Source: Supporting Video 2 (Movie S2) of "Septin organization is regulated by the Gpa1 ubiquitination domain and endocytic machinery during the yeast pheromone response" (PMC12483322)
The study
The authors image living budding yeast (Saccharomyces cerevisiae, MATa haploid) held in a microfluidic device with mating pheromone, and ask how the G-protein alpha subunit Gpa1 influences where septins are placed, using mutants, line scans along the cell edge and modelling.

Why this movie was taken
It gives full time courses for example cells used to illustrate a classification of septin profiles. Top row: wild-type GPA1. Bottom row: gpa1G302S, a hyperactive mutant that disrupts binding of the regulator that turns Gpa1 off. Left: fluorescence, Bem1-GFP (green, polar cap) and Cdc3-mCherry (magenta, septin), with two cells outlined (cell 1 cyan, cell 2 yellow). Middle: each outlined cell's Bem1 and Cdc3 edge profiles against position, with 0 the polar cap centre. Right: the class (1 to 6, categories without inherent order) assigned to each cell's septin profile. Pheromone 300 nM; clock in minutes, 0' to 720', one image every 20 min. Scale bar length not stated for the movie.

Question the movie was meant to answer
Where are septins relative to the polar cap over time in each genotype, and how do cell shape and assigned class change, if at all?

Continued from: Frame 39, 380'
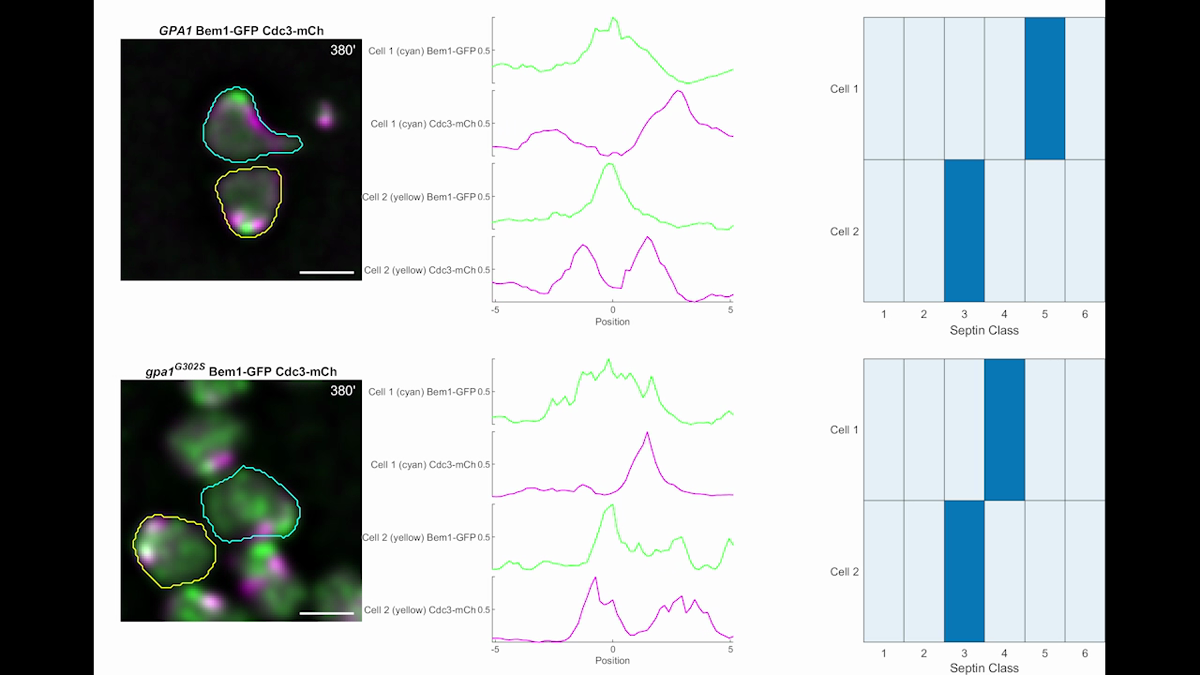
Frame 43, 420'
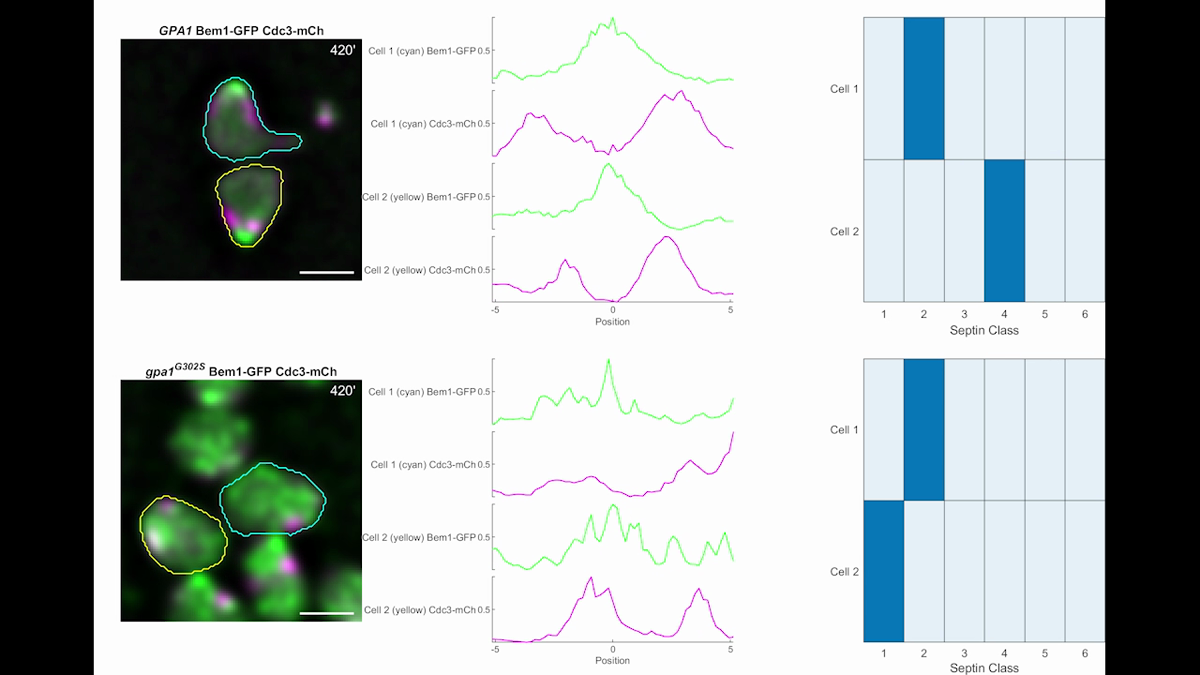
Both wild-type cells are now extending projections from their new polarity sites and clearing septins from the tips. In the upper cell, the new end lengthens beneath its Bem1 cap while the old projection remains capless. The weak second Cdc3 flank strengthens by 400', so septins now lie on both sides (class 5 to 2), supporting a new collar at this base. In the lower cell, the capped end tapers, its Cdc3 peaks move apart and Cdc3 at the cap centre falls to near zero. Its class 4 reflects unequal flanks, not lost separation; membrane insertion at the tip is probably pushing septins back.

The outlined mutant cells still lack projections. Cell 1 focuses Bem1 at 400' with Cdc3 beside it, but by 420' Bem1 is patchy and its reference peak has jumped while the Cdc3 patch stays where it was, so class 2 does not mean a collar. The display is rescaled in each image to its brightest signal, so the brighter, grainier look of the neighbours need not mean more Bem1. Cell 2 keeps one Cdc3 patch overlapping Bem1 and another farther away; its change from class 3 to 1 involves little septin rearrangement.

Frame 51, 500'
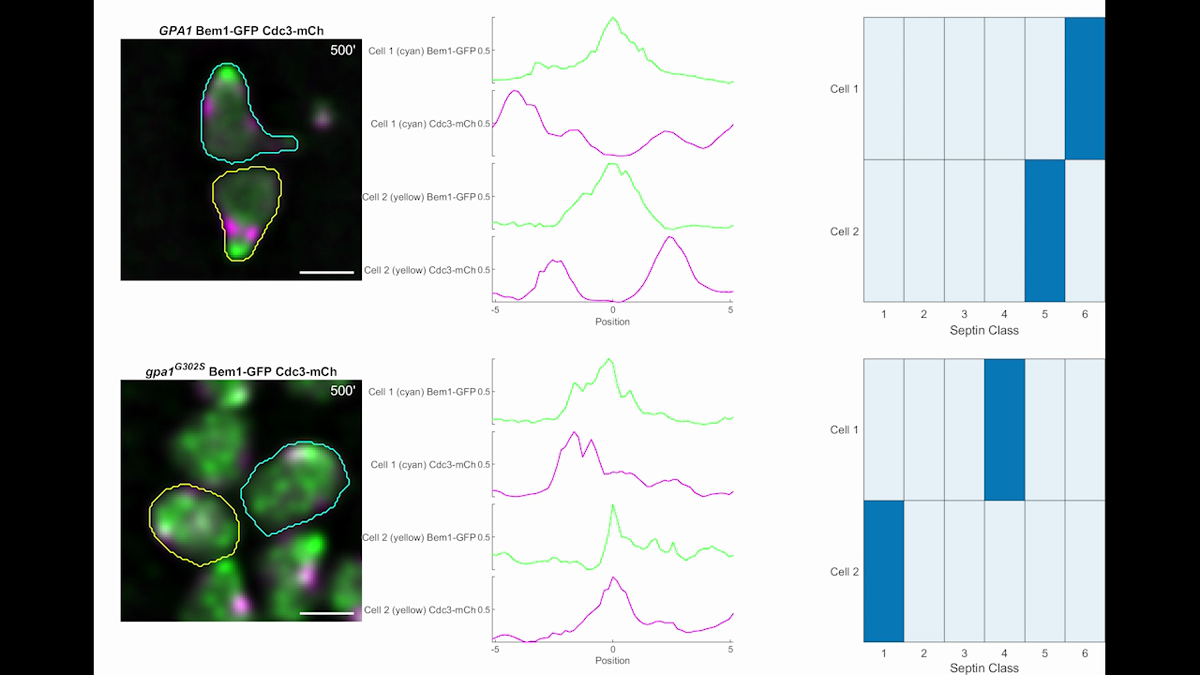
Both wild-type cells continue extending their projections, with septins staying behind the growing tips. In the lower cell, two Cdc3 patches bracket the projection base, and the septin-free gap under the Bem1 cap widens, mostly after 440'. Its class 4 to 5 change therefore marks growing separation, consistent with membrane insertion at the tip. In the upper cell, one Cdc3 flank ends farther from the cap while the other stays weaker and broken up (class 2 to 6), suggesting an uneven collar being left behind.

Mutant cell 1 relocates polarity. Its old Cdc3 patch persists through 460', then fades as Bem1 concentrates along another edge. Cdc3 appears there, overlapping one side of the Bem1 zone (class 1, then 4), so septins probably reassembled within the new polarity zone. Cell 2 loses its distant Cdc3 peak by 440' and stays class 1, with Cdc3 centred on Bem1 by 500'. This persistence is stronger evidence of poor exclusion, but unoutlined mutant neighbours show Cdc3 beside capped ends, so the defect is not absolute.

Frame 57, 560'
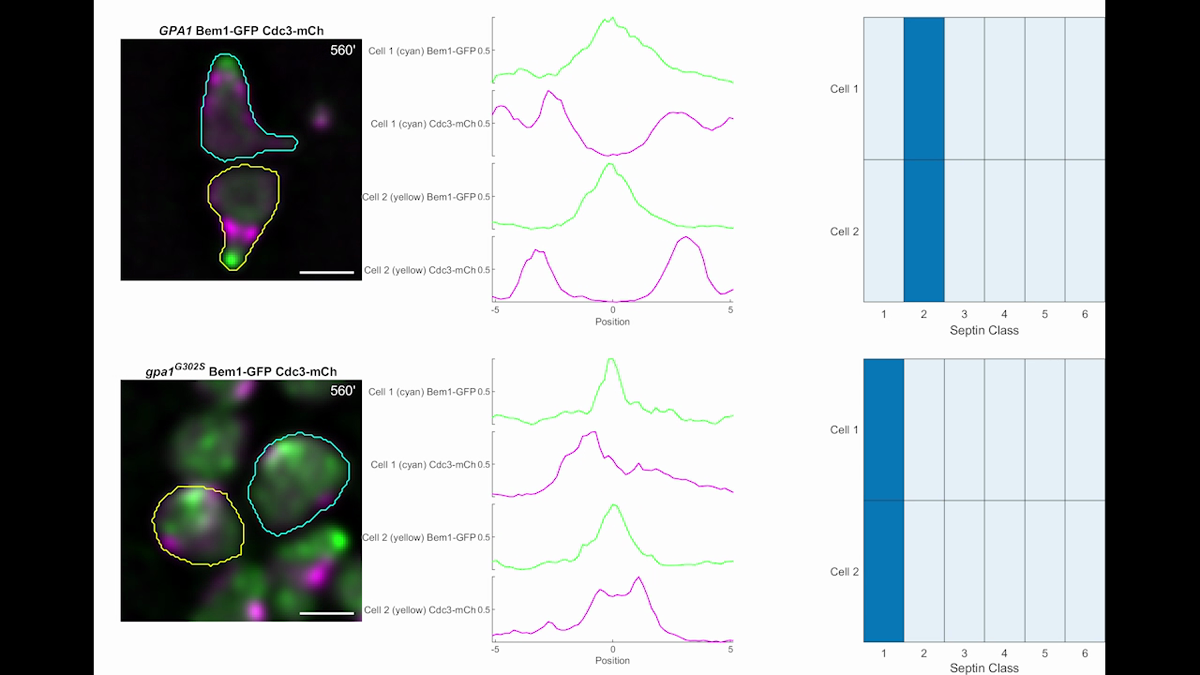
Both wild-type cells keep extending their projections. In the lower cell, the tip narrows and lengthens under a compact Bem1 cap, while two Cdc3 patches stay at its base and end farther from the cap. Its class alternates between 5 and 2 as the relative heights of the patches vary, but the collar arrangement persists. In the upper cell, the distant Cdc3 flank falls farther behind the tip, while a weaker site nearer the cap strengthens and becomes the main peak by 560'. The class change from 6 to 2 probably reflects new septin assembly behind the advancing tip rather than old septins moving forward.

Mutant cells remain rounded. Cell 1's Cdc3 stays on one side of a fairly stable Bem1 zone; their slightly closer peaks change class 4 to 1. Cell 2 remains class 1, but its polarity has probably relocated: Cdc3 appears near the upper neighbour by 520' and Bem1 focuses there by 560', while an older Cdc3 patch persists elsewhere. Septins thus overlap a new site too, although the neighbour's signal may contribute.

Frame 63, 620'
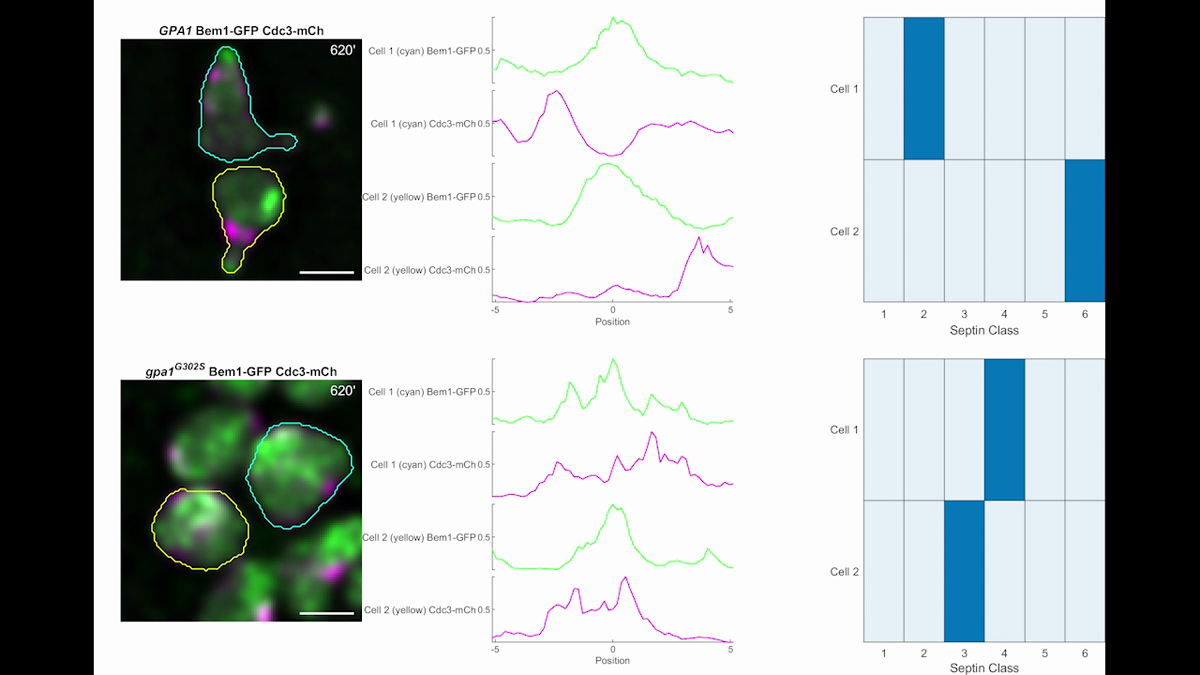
The lower wild-type cell has now abandoned its projection tip and established polarity on the cell body, repeating what its partner did around 320'. Its tip cap and paired Cdc3 patches persist through 600' while the projection neck narrows; by 620' only weak Bem1 remains at the tip, and a bright Bem1 patch lies along the side of the body. Cdc3 stays at the old neck, so its change from class 2 to 6 reflects cap relocation rather than septin movement. Almost no Cdc3 accompanies the new site, suggesting that polarity is established before septins are recruited. The upper cell keeps its tip cap, with one strong and one broad, diffuse Cdc3 flank (class 2).

The mutant cells remain rounded, with unstable, multi-peaked Bem1. Cell 1's class 1 to 4 change is probably partly a shifting reference peak. Cell 2's older, distant Cdc3 patch fades, while Cdc3 near the cap splits into two peaks, one still overlapping Bem1 (class 3), so exclusion remains incomplete.

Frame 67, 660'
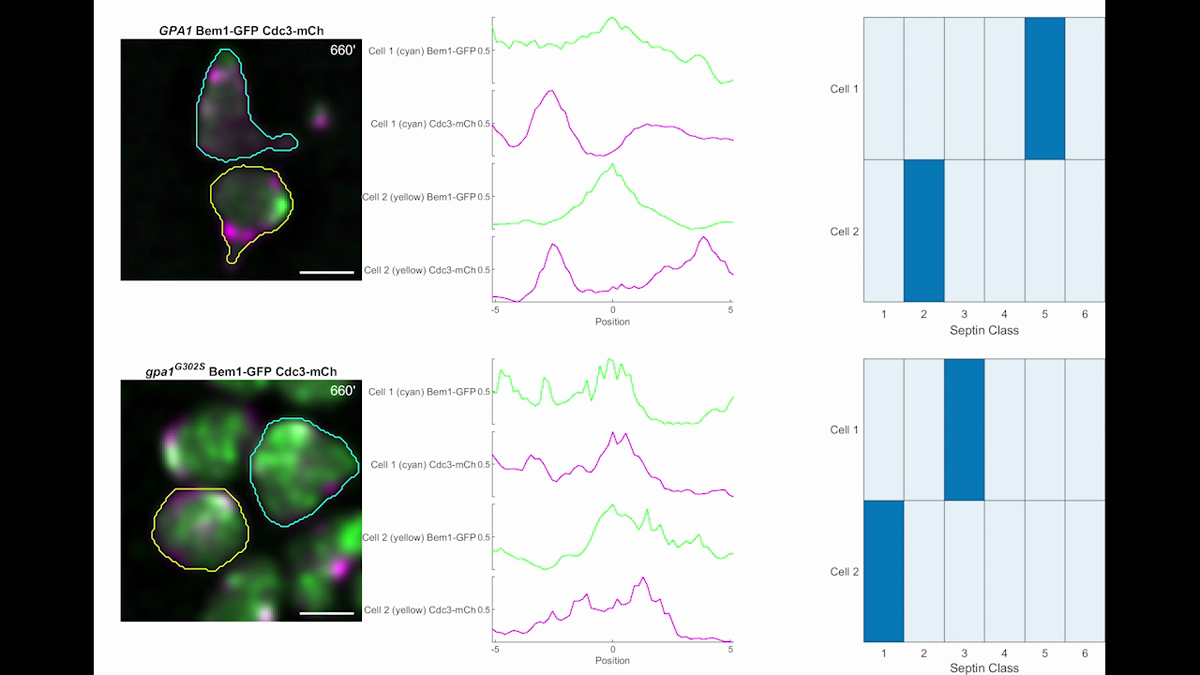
The lower wild-type cell is now assembling septins around its new polarity site. Bem1 sharpens into a compact cap on the side of the body, which bulges slightly beneath it by 660'. Cdc3 is still almost entirely at the old neck at 640', but a distinct new patch borders the cap by 660'. This supports polarity being established before septins arrive, with a lag of roughly 20 to 60 min given one image every 20 min. Class 2 here combines that new patch with the old neck septins on the other side, so it is not yet a complete new collar.

The upper cell's tip Bem1 weakens and spreads by 660' and its projection has stopped lengthening, while its main Cdc3 patch barely moves (class 2, then 4, then 5). Polarity there may be collapsing, though no replacement cap is visible.

Both outlined mutant cells remain without projections. Cell 1's Cdc3 sits beside Bem1 at 640', then coincides with a broad, multi-peaked Bem1 zone (class 4 to 3), probably partly a reference shift. Cell 2's Cdc3 is centred on Bem1 at 640' and stays within its broadened zone (class 1), so exclusion remains poor. A round, unoutlined mutant neighbour now holds a compact Bem1 crescent on its edge, and Cdc3 lies along the same crescent at close to its peak level. Here focused polarity still overlaps septins, so patchy Bem1 is not the only reason for overlap.

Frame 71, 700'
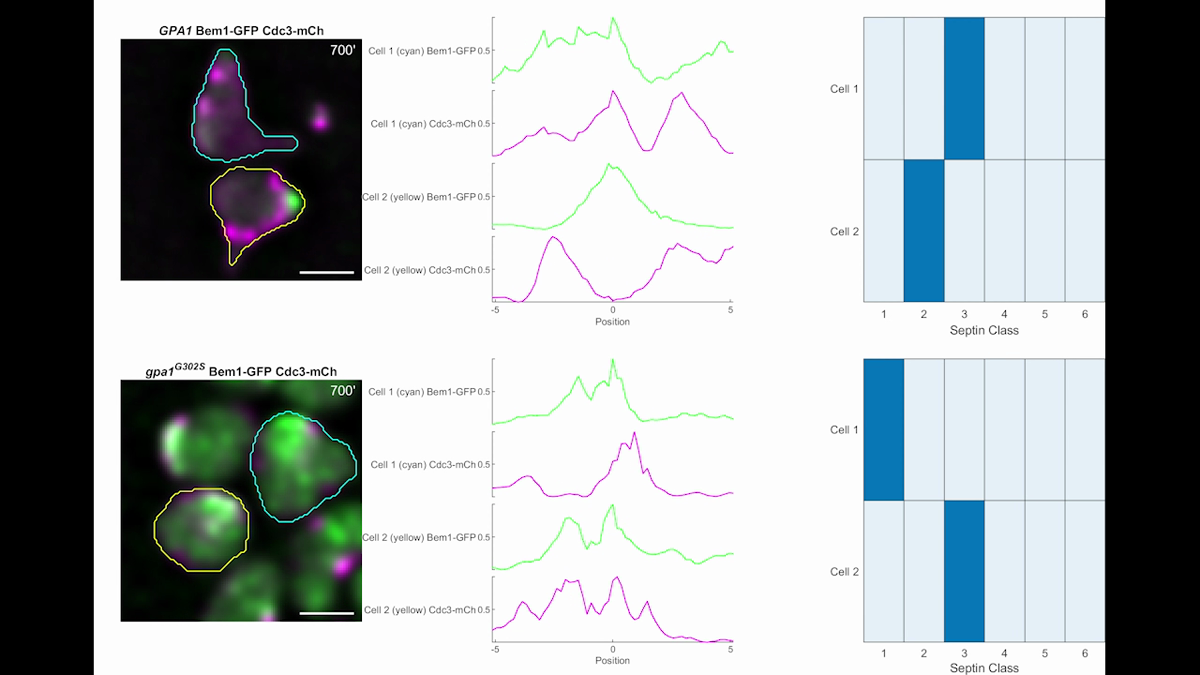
The lower wild-type cell is now growing a projection from its new site and completing septin placement on both sides of it. The body bulges to a point beneath the compact Bem1 cap, and Cdc3 extends along the flank between the old neck and the cap, forming a nearer peak while the neck signal persists. Cdc3 at the cap centre drops almost to zero. Class 2 is unchanged, but it now probably reports a real new collar, built by redistributing neck septins or by fresh assembly.

The upper wild-type cell loses its tip cap, confirming the suspected collapse. Bem1 is weak and spread along the body, while the tip Cdc3 stays put and a second Cdc3 patch brightens on the flank within the diffuse Bem1 zone (class 5 to 3). No focused replacement has formed.

Mutant cell 1 consolidates its scattered Bem1 by 700', with Cdc3 overlapping one side (class 4 to 1). Cell 2's Bem1 splits, with several Cdc3 peaks still inside its zone (class 1 to 3). Refocusing Bem1 thus still does not clear septins.

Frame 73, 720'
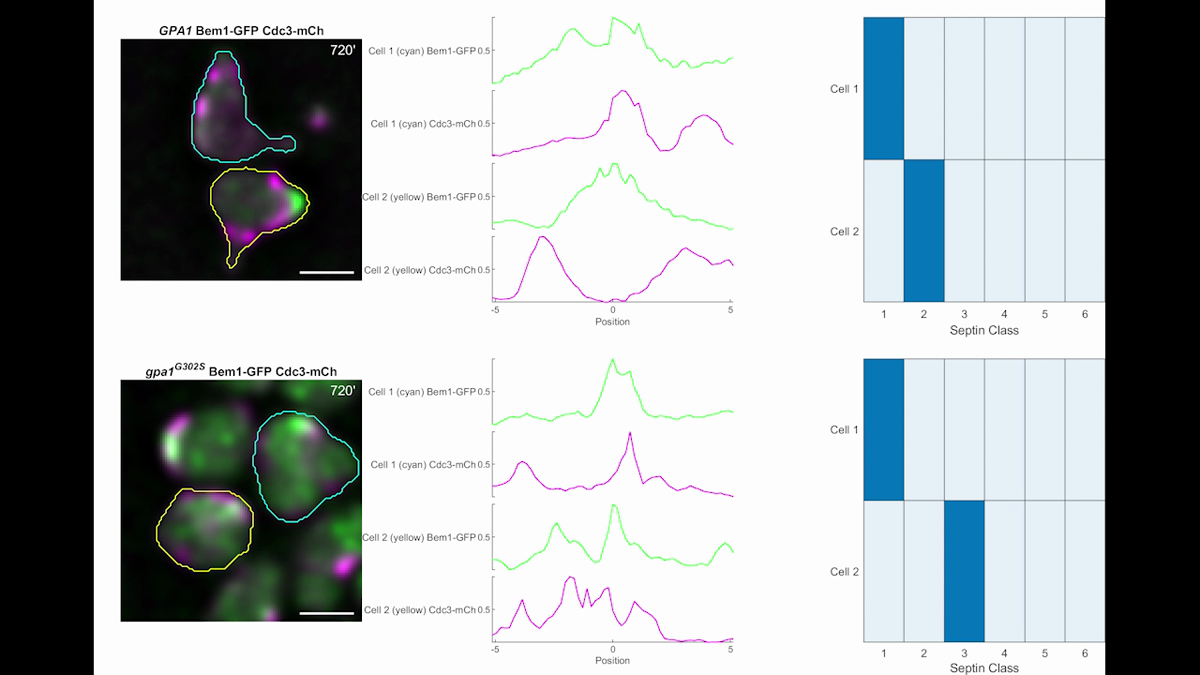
The lower wild-type cell keeps extending its second projection and pushing septins away from the tip. Its Cdc3 peaks move slightly farther apart and the septin-free gap widens beneath the Bem1 cap (class 2), consistent with continued membrane insertion. In the upper wild-type cell, Cdc3 at the old tip weakens relative to the flank patch, which now coincides with the strongest part of a still broad Bem1 zone (class 3 to 1). Wild-type septins can thus overlap unsettled polarity, so overlap alone does not distinguish the mutant.

Mutant cell 1's two Bem1 peaks nearly merge into one compact zone, but a sharp Cdc3 peak remains inside it (class 1); the cell's blunt corner, which makes "rounded" only approximate, carries no cap. Cell 2 keeps split Bem1 among several Cdc3 peaks (class 3). The round unoutlined neighbour keeps its compact Bem1 crescent with Cdc3 still running through and beyond it.

By 720', each wild-type cell has repeatedly separated septins from growing tips, whereas the two outlined mutants separated them only briefly. Excess Gpa1 activity probably disrupts septin placement, but failed sustained growth could also contribute: mutant neighbours that grew tapered, capped ends kept Cdc3 beside the cap, while this round one did not.

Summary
In wild-type GPA1 cells, the Bem1-marked polarity site directs growth while Cdc3 settles behind it. The pair first completes a budding cycle: a small bud with Bem1 inside and Cdc3 at its neck appears by 20', and the neck septins fade by 80'. The former bud (upper cell) tapers into a projection from about 100–120', with Cdc3 flanking a cleared cap by 240'. It withdraws its cap by 320', then polarizes and bulges at a second site by 380'. That projection lengthens until about 600' and its cap has dispersed by 700'. The lower cell follows later: flanking septins at 380', a long projection with septins left at its base by 560', cap relocation by 620', and a second projection by 700–720'. Membrane insertion at the tip probably clears septins, as exocytosis does in the new bud ring (PMC3730058), while new assembly or redistribution builds each later collar.

The two outlined gpa1G302S cells enlarge, ending larger than the wild-type pair, but make no sustained projection. Their Bem1 repeatedly splits, refocuses and moves, and Cdc3 usually overlaps the polarity zone or lies close beside it. Unoutlined mutant neighbours differ: some grow tapered, capped ends with Cdc3 at the side, one with Cdc3 on both sides at 300–360'. Persistent Gpa1 activity may disturb septin placement directly or by destabilizing polarity.

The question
The movie answers this partly. During sustained growth, wild-type septins lie behind the cap and often flank it (240', 380', 560'; lower cell at 720'). In the outlined mutants they are mostly overlapping or one-sided (240', 380', 560', 720'), with brief separation at 300'. Wild-type cells change from compact to projected, then form second projections; the outlined mutants enlarge and stay broadly rounded. Classes change repeatedly in both genotypes, without a fixed sequence. Label swaps, neighbour signal and jumping Bem1 peaks cause some changes, and each trace covers a fixed edge length, under half the edge of most cells by the end, so distant septins go unscored. Wild-type overlap at 720' shows that class 1 is not mutant-specific, and the flanked mutant neighbour shows that separation is not wild-type-specific. Two outlined cells per genotype cannot establish frequencies or separate Gpa1 effects from failed growth.

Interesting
1. Polarity precedes septins at the lower wild-type cell's second site: Bem1 is there by 620', but bordering Cdc3 appears only by 660'. The cap may recruit septins. The order is fairly certain in this cell; the lag could be 20 to 60 min. Faster imaging with optogenetic Cdc42 activation could test it.

2. New collars may arise by two routes. In the upper cell, Cdc3 spreads from the old neck toward the new cap (380'); in the lower, a separate patch appears while neck septins persist (660'). This could mean recycling versus fresh assembly. I am moderately sure of the pattern, not the source. Photoconvertible Cdc3 would distinguish them.

3. Unoutlined mutant neighbours go both ways. One with a tapered, capped end has two Cdc3 patches flanking a septin-poor cap (300–360'), whereas a round one with an equally compact Bem1 crescent keeps Cdc3 along it (640–720'). Septin clearance in the mutant may therefore track tip growth more than Bem1 focus. Confidence is moderate for the patterns and low for the cause, since these cells lack profiles. Scoring many cells for both growth and septin position, or blocking tip growth in wild type, could test it.

